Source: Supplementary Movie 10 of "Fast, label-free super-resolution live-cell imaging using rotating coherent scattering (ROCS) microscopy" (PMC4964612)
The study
The authors image unlabelled cells with scattered laser light (488 nm). The light enters at a shallow angle and is totally reflected at the coverslip, so mainly structures near the coverslip scatter it; the reflected beam is blocked (dark field). Normally the beam circles through all directions during each camera exposure.

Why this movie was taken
It is one of four control movies, of a living or a fixed cell, each with a rotating or a stationary beam. Here an untreated, living J774 mouse macrophage is lit from one fixed direction, with the scan mirror at rest. There is no dye: grey level is scattered light intensity, and laser light from one direction also produces interference patterns (speckle). Single panel. Exposure 50 ms, camera rate 20 Hz; the printed clock runs from 0.00 to 5.00 s over 51 frames, so about 0.1 s per frame shown. Scale bar 5 µm. The lighting direction and cell outline are not marked.

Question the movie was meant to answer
With the illumination direction held still, does the speckle pattern change over time, and if so, where?

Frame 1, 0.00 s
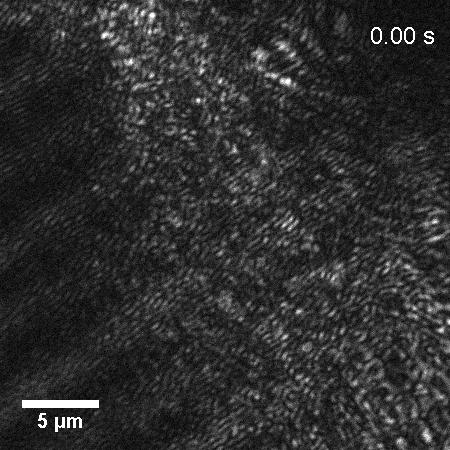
A living J774 macrophage lies against the coverslip, and its own material makes the contrast: mainly the actin-rich cortex and any vesicles close enough to the glass to scatter the totally reflected light, since smooth flat membrane scatters little (PMC8975811). In macrophages generally, actin turnover and myosin keep the cortex restless, while motors and thermal agitation jostle the vesicles beneath. Light scattered by many such structures interferes, so one grain here is usually the summed signal of several neighbours rather than one organelle. Shifts of a fraction of the 488 nm wavelength, too small to see as movement, can therefore make a grain brighten, fade or jump. With the beam direction fixed, grains that change over time would point to moving cell material, provided the stage and laser are steady.

At this instant grains fill two broad regions joined by a dimmer zone, but speckle from one direction does not resemble the cell (PMC8975811), so brightness is a poor guide to contact. In the rotating-beam movie of what is apparently the same cell, the body runs through the region beside the short bright row and through the joining zone, with filopodia along one margin. The far dense region lies mostly beyond that margin, so it is probably light scattered onward from the cell. The bright row and its loop sit at the margin and may be an edge structure or interference. One frame cannot show which parts are moving.

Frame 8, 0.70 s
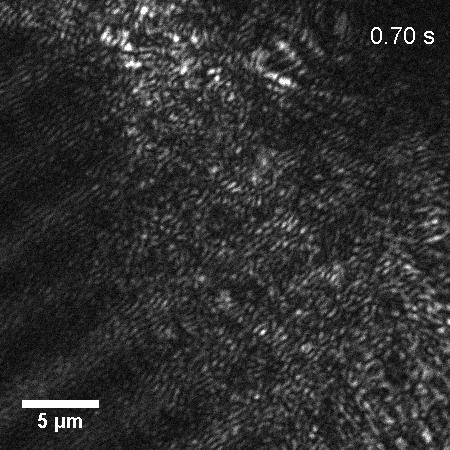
The macrophage is rearranging the material of its body while the light around it stays nearly still. In the dense region nearest the bright row, about a third of the brighter grains are lost every 0.1 s and about half within 0.2 s. The dimmer joining zone turns over more slowly, keeping about half of its grains for 0.4-0.5 s, so mobility differs within the cell itself. The bright row and the far dense region keep their patterns throughout, and the striped cluster beyond the joining zone keeps much of its own. That contrast argues against stage drift or laser fluctuation, which should disturb the whole field.

Partial replacement in 0.1 s needs only shifts of tens of nanometres. In another J774 cell imaged with the rotating beam, speeds spread by about 360 nm/s, or 36 nm in 0.1 s, and actin reorganization was thought the likeliest source of fast cortex activity (PMC8975811). Vesicle transport or thermal jostling would also fit, and the grains cannot separate them. The far pattern, lying mostly beyond the cell margin, is probably steady because little cell material moves there, not because it is anchored. From about 0.5 s a few grains in the outer part of the restless region flare, perhaps as cortex nears the glass, though chance interference could also explain it.

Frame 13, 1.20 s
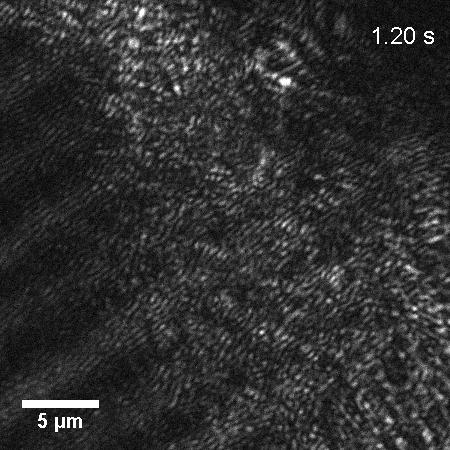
The macrophage keeps churning the same territory, with no visible flow or spread of the restless zone. Its material there reshuffles between neighbouring frames without any common direction, which fits many small movements in different directions better than one sheet sliding as a unit, though speckle could hide a slow drift.

The outer brightening did not build. A few intense grains flare repeatedly near the same spots until about 1.1 s, then give way to a more even texture by 1.2 s. That weakens the idea of cortex steadily settling onto the glass and favours changing interference, perhaps around a slower scatterer beneath faster ones. A hazy patch in the joining zone likewise keeps its place while its fine grains change, so it may be a longer-lived structure, such as a vesicle cluster or membrane fold.

The bright row stays put. Its outer end has brightened since about 0.6 s, and the grain next to it begins to dim at 1.1 s. Small shifts of an edge structure would do this, but so would a slight change in interference, since a similar striped patch beside the fixed cell also changes slowly. The right-hand part of the far dense region remains largely recognisable.

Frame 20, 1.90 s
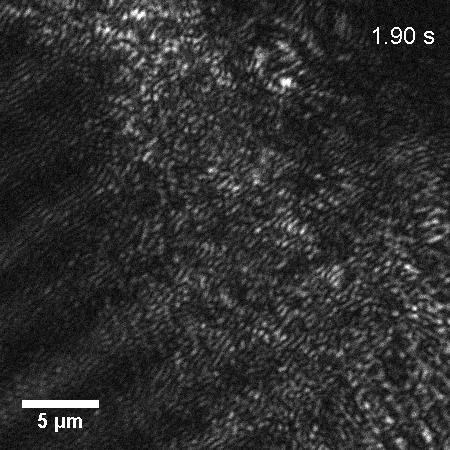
The macrophage keeps reshuffling the same dense region and joining zone with no net advance, retreat or flow. Flares in its outer part come and go, so they do not show cortex settling onto the glass. Not everything is equally fast, however: a short streak on the flank facing the dark area keeps its place from about 1.6 to 1.9 s while nearby grains are replaced. In the rotating-beam companion this flank is the cell's edge and carries bright structures that change more slowly than the interior, so the streak may mark a small fold, protrusion base or contact there, though grains can also last by chance.

The hazy patch in the joining zone brightens and dims within a few tenths of a second and is dimmer at 1.9 s, but stays in place. The row's bright end holds still while the grain next to it fades to little more than half and the loop beside it breaks into fragments. That could be mobile cortex near a fixed point, or only interference. The far dense region still keeps nearly all of its grains after 0.7 s, so stage drift or beam wander remains an unlikely cause of the fast changes inside the cell.

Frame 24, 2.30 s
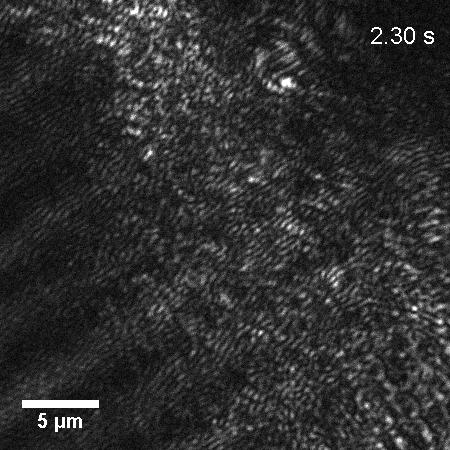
The macrophage still reshuffles its restless zone from frame to frame, but a few structures there outlast the grains around them. On the flank facing the dark area, the short streak and a small cluster nearby dim around 2.1 s, then brighten again at nearly the same places, the cluster by 2.2 s and the streak by 2.3 s. Return to the same site favours scatterers held in place, perhaps folds, contacts or tethered vesicles at the cell edge, whose light is altered by moving neighbours or a slight change in height; two chance recurrences remain possible. The hazy patch in the joining zone also persists while its fine grains change.

Beside the bright end of the row, a curved chain of grains now links it to the loop, while the grain that used to be the row's second brightest stays dim. The arrangement is therefore changing around a fixed bright end rather than simply coming apart, through small shifts at the cell edge or changing interference. The far dense region largely keeps its pattern, so the fast change remains confined to the cell.

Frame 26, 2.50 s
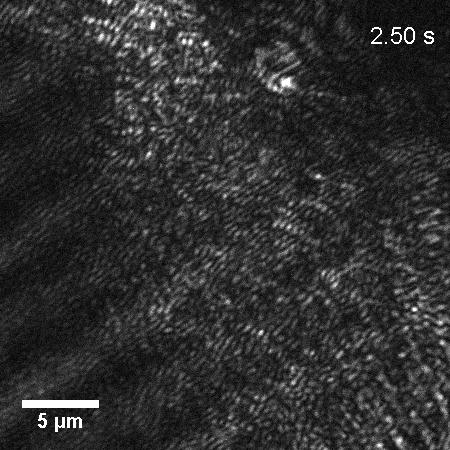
The macrophage continues to reshuffle its restless zone without net movement, but the background beyond it also jumps. Between 2.3 and 2.4 s the pattern changes abruptly across the far dense region and part of the dark side, while the bright end of the row holds and the cell's own zone turns over no faster than usual. Because much of the altered pattern lies beyond the cell outline, it does not show cell material there loosening. A brief optical or mechanical disturbance would fit, as would light that has passed through the moving cell before reaching that area.

The longer-lived sites are becoming more convincing. The short streak on the flank facing the dark area stays at the same place through 2.5 s, though dimmer, while the nearby cluster breaks into a row of separate grains at nearly the same position. This fits folds, contacts or tethered vesicles at the cell edge whose light is altered by moving neighbours, although the streak could still be a lasting speckle grain.

The hazy patch in the joining zone also remains, yet a bright grain just beside it fades over 0.2 s. Slow and fast material therefore probably lie within about a micrometre of each other, or overlap at different heights.

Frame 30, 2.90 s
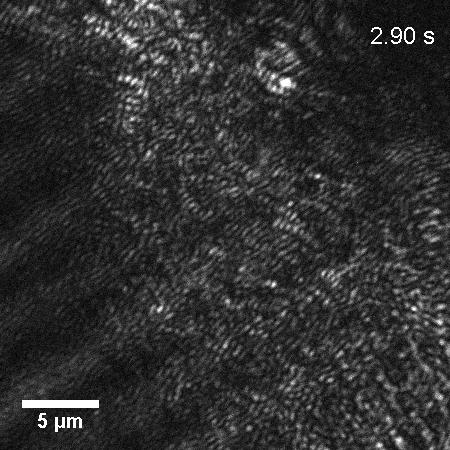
The macrophage's restless zone keeps turning over at its usual rate, while the background beyond the cell settles back. Along the flank facing the dark area, a curved chain of grains about 3 µm long can be recognised from 2.7 to 2.9 s, but its grains change from frame to frame about as much as those elsewhere in the zone. So it is better read as scatterers strung along the cell edge, or a chance alignment, than as a pause in movement. A bright pair farther inside appears at 2.8 s and is gone at 2.9 s.

The short streak recovers from its dimming at 2.6 s and brightens steadily at the same site to 2.9 s, strengthening the case for a scatterer held in place. The hazy patch also stays, though it is unusually faint at 2.8 s.

By 2.8 s the far dense region again closely resembles its pattern at 2.3 s, including its forked line. A change that mostly reverses within about 0.4 s is more like a small disturbance of the light than lasting rearrangement of cell material. The bright row's end holds while the loop's internal stripes shift.

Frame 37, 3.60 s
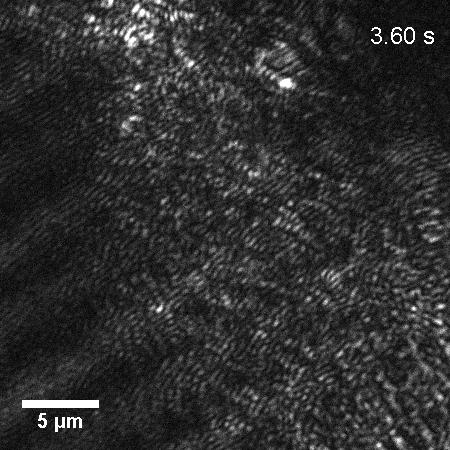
The macrophage's flank now turns over a little more slowly than the rest of its restless zone. The curved chain of grains loses its overall order between 3.0 and 3.2 s, yet individual sites within it last: a bright grain near its upper end persists from 3.0 to 3.6 s, and near its lower end a hooked pattern about 1 µm across takes shape from about 3.1 s and is clear from 3.4 to 3.6 s. These may be folds or contacts at the cell edge, or slow vesicles amid faster material, but the hook alone does not prove a vesicle rim. The slowing is modest, so a chance lull is still possible. The short streak is sharp until 3.1 s, then fades to a faint patch, so nothing there is held permanently in view. The hazy patch remains.

The outer part of the zone meanwhile becomes brighter, by about a fifth since the start, while the neighbouring core does not. Cortex or vesicles gradually coming nearer the glass there would fit, though the light gives no direct measure of height.

The bright row's end holds while the stripes in its loop become more regular at steady brightness. The far dense region keeps its forked line and outer grains.

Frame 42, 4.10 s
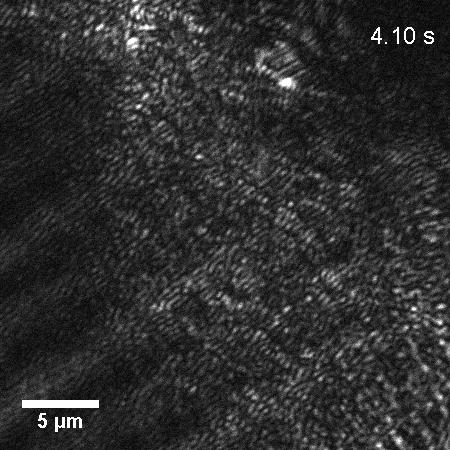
The macrophage is still churning its restless zone, and between 3.9 and 4.0 s its core reshuffles more than at any earlier step while the background outside stays steady, so this is a change within the cell. Several sites are nevertheless slow enough to outlast their neighbours. The lower limb of the hook is gone by 3.7 s, but its upper grain stays until about 3.9 s, so the hook was probably not one vesicle rim. The short streak's site lights up again at 3.7 s and fades by 4.0 s, as a scatterer held in place would if its light were altered by neighbours. From 3.8 to 4.1 s, a small striped patch inside the flank and a grain in the joining zone stay near the same places, the grain shifting by at most a few hundred nanometres. In the outer part, which dims again by 4.0 s, one bright site persists, gathering into a compact spot. Slowed vesicles or small contacts would fit, though speckle cannot identify them. The hazy patch remains, faintly.

The bright row's end holds beside regular stripes. The far dense region keeps its forked line. A grain at its inner edge, probably within the lower cell body, starts to fade after lasting to 3.9 s.

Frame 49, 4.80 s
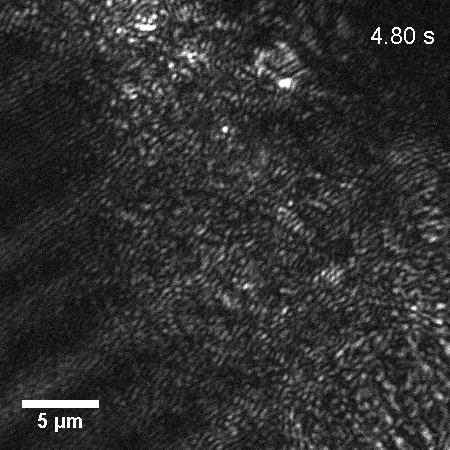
The macrophage churns its restless zone slightly faster than before: nearest the bright row, rather more than half of the grains now survive each 0.1 s instead of about two thirds. Slow sites turn over too. The striped patch inside the flank and the grain in the joining zone last until about 4.3 s and are gone by 4.4 s, so whatever held that material did so only for a few tenths of a second.

A new site then appears near the joining zone: a bright grain with a short tail at 4.6 s becomes one compact spot by 4.7 s and stays within about 0.2 µm to 4.8 s while its neighbours are replaced. A vesicle pausing close to the glass would fit, but its tail vanishing so quickly suggests interference also shapes it. Between the outer part and the bright row, a cluster likewise brightens from about 4.5 s and partly keeps its arrangement.

The hazy patch remains, recovering slightly by 4.6-4.7 s. The row's end holds while its loop keeps a regular set of stripes that shift a little. The far dense region keeps many bright grains, though its forked line is less distinct. That slow change need not come from the cell, because the fixed cell's pattern also drifts over seconds.

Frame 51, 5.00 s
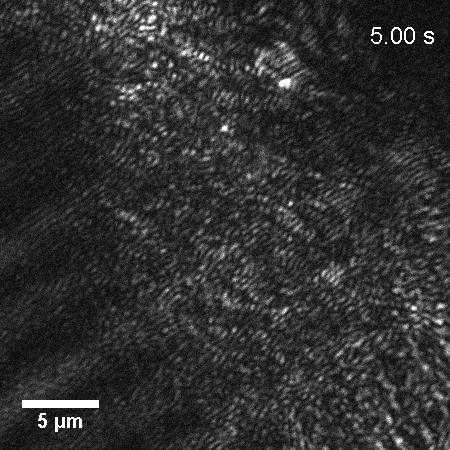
The macrophage ends as it began, reshuffling its restless zone without net movement while a few scatterers there hold their places. The compact spot near the joining zone dims by about a quarter at 4.9 s without disappearing and is bright again by 5.0 s, within about 0.1 µm of its earlier position. One scatterer held near the glass, such as a vesicle or small contact, would fit, its light altered by moving neighbours or a slight height change. Another streak has sharpened along the flank facing the dark area, but about 4 µm from the earlier one, whose own site is dim; it is a separate site, not a return.

The row's end and striped loop hold, and most of the far dense region keeps its pattern. Over five seconds, then, speckle changes fastest within the cell body, and in the fixed-cell companion that fast change is gone: its pattern stays almost identical between frames and alters only slowly over seconds. The fast part therefore comes from the living cell. This movie cannot separate motor-driven or actomyosin activity from thermal jostling; even the fixed-cell control loses both, since fixation crosslinks the material.

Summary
The living macrophage scatters light mainly from cortex and vesicles near the glass. Light from neighbouring structures interferes, so movements well under a wavelength can change the grains. Throughout 0.00-5.00 s, the cell reshuffles material in its body, which by comparison with the rotating-beam movie covers the dense region nearest the bright row and the adjoining dimmer zone. Near the row, about a third of the bright grains are lost every 0.1 s and half within about 0.2 s; in the dimmer zone half last 0.4-0.5 s. There is no net flow or advance. A few sites last longer, such as a streak on the flank, seen on and off from about 1.6 to 3.8 s, and a compact spot at 4.6-5.0 s. The flank slows modestly from 3.0 to 3.7 s, and the core turns over slightly faster from 3.9 s.

The far dense region and the bright row with its striped loop are much steadier. The far region lies mostly beyond the cell margin, so its light probably reaches there from the cell rather than marking anchored material. It jumps between 2.3 and 2.4 s and mostly returns by 2.8 s, without a matching change in the cell's turnover.

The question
Yes, the speckle changes with the beam held still, and the fast change is concentrated in the cell body. It is fastest in the dense region nearest the bright row, slower in the joining zone, and slowest in the far dense region and at the row's bright end, as any neighbouring frames from 0.00 to 0.70 s show. The fixed-cell movie with a still beam supports this: its pattern is almost unchanged between frames, though it drifts over seconds. The fast change therefore comes from the living cell, whereas slow change in the far region or loop cannot be credited to it. The movie answers when and where clearly, but the cause only partly: motor-driven, actomyosin and thermal motion cannot be separated, and fixation suppresses all of them.

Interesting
First, turnover differs about twofold within the cell body, over several micrometres. This could reflect a more active cortex, more vesicles, or a different share of steady background light. I am confident of the difference, but not of its cause. Mapping decorrelation times, then imaging actin and vesicle markers in the same cell, would test it. In other J774 cells imaged with the rotating beam, actin reorganization was thought the likeliest source of fast cortex activity (PMC8975811). ATP depletion or microtubule and myosin inhibitors could separate active from thermal motion, though they may also change cortical stiffness.

Second, a few sites outlast or return among faster grains, such as the flank streak and the spot at 4.6-5.0 s. They could be folds or contacts at the cell edge, or tethered vesicles. My confidence is low, because speckle can recur by chance. Rotating-beam imaging alternated with lysosome, endosome or adhesion labelling would help, with recurrence compared against simulated speckle.

Third, the striped loop changes beside a fixed bright end. A similar striped patch appears beyond the fixed cell, where the rotating beam shows nothing, and it changes about as much over five seconds. So it may be interference rather than membrane moving around an adhesion; my confidence that it is a cell structure is low. Stepping the beam direction would test it: a real structure should stay put, whereas an interference pattern should change with the beam.

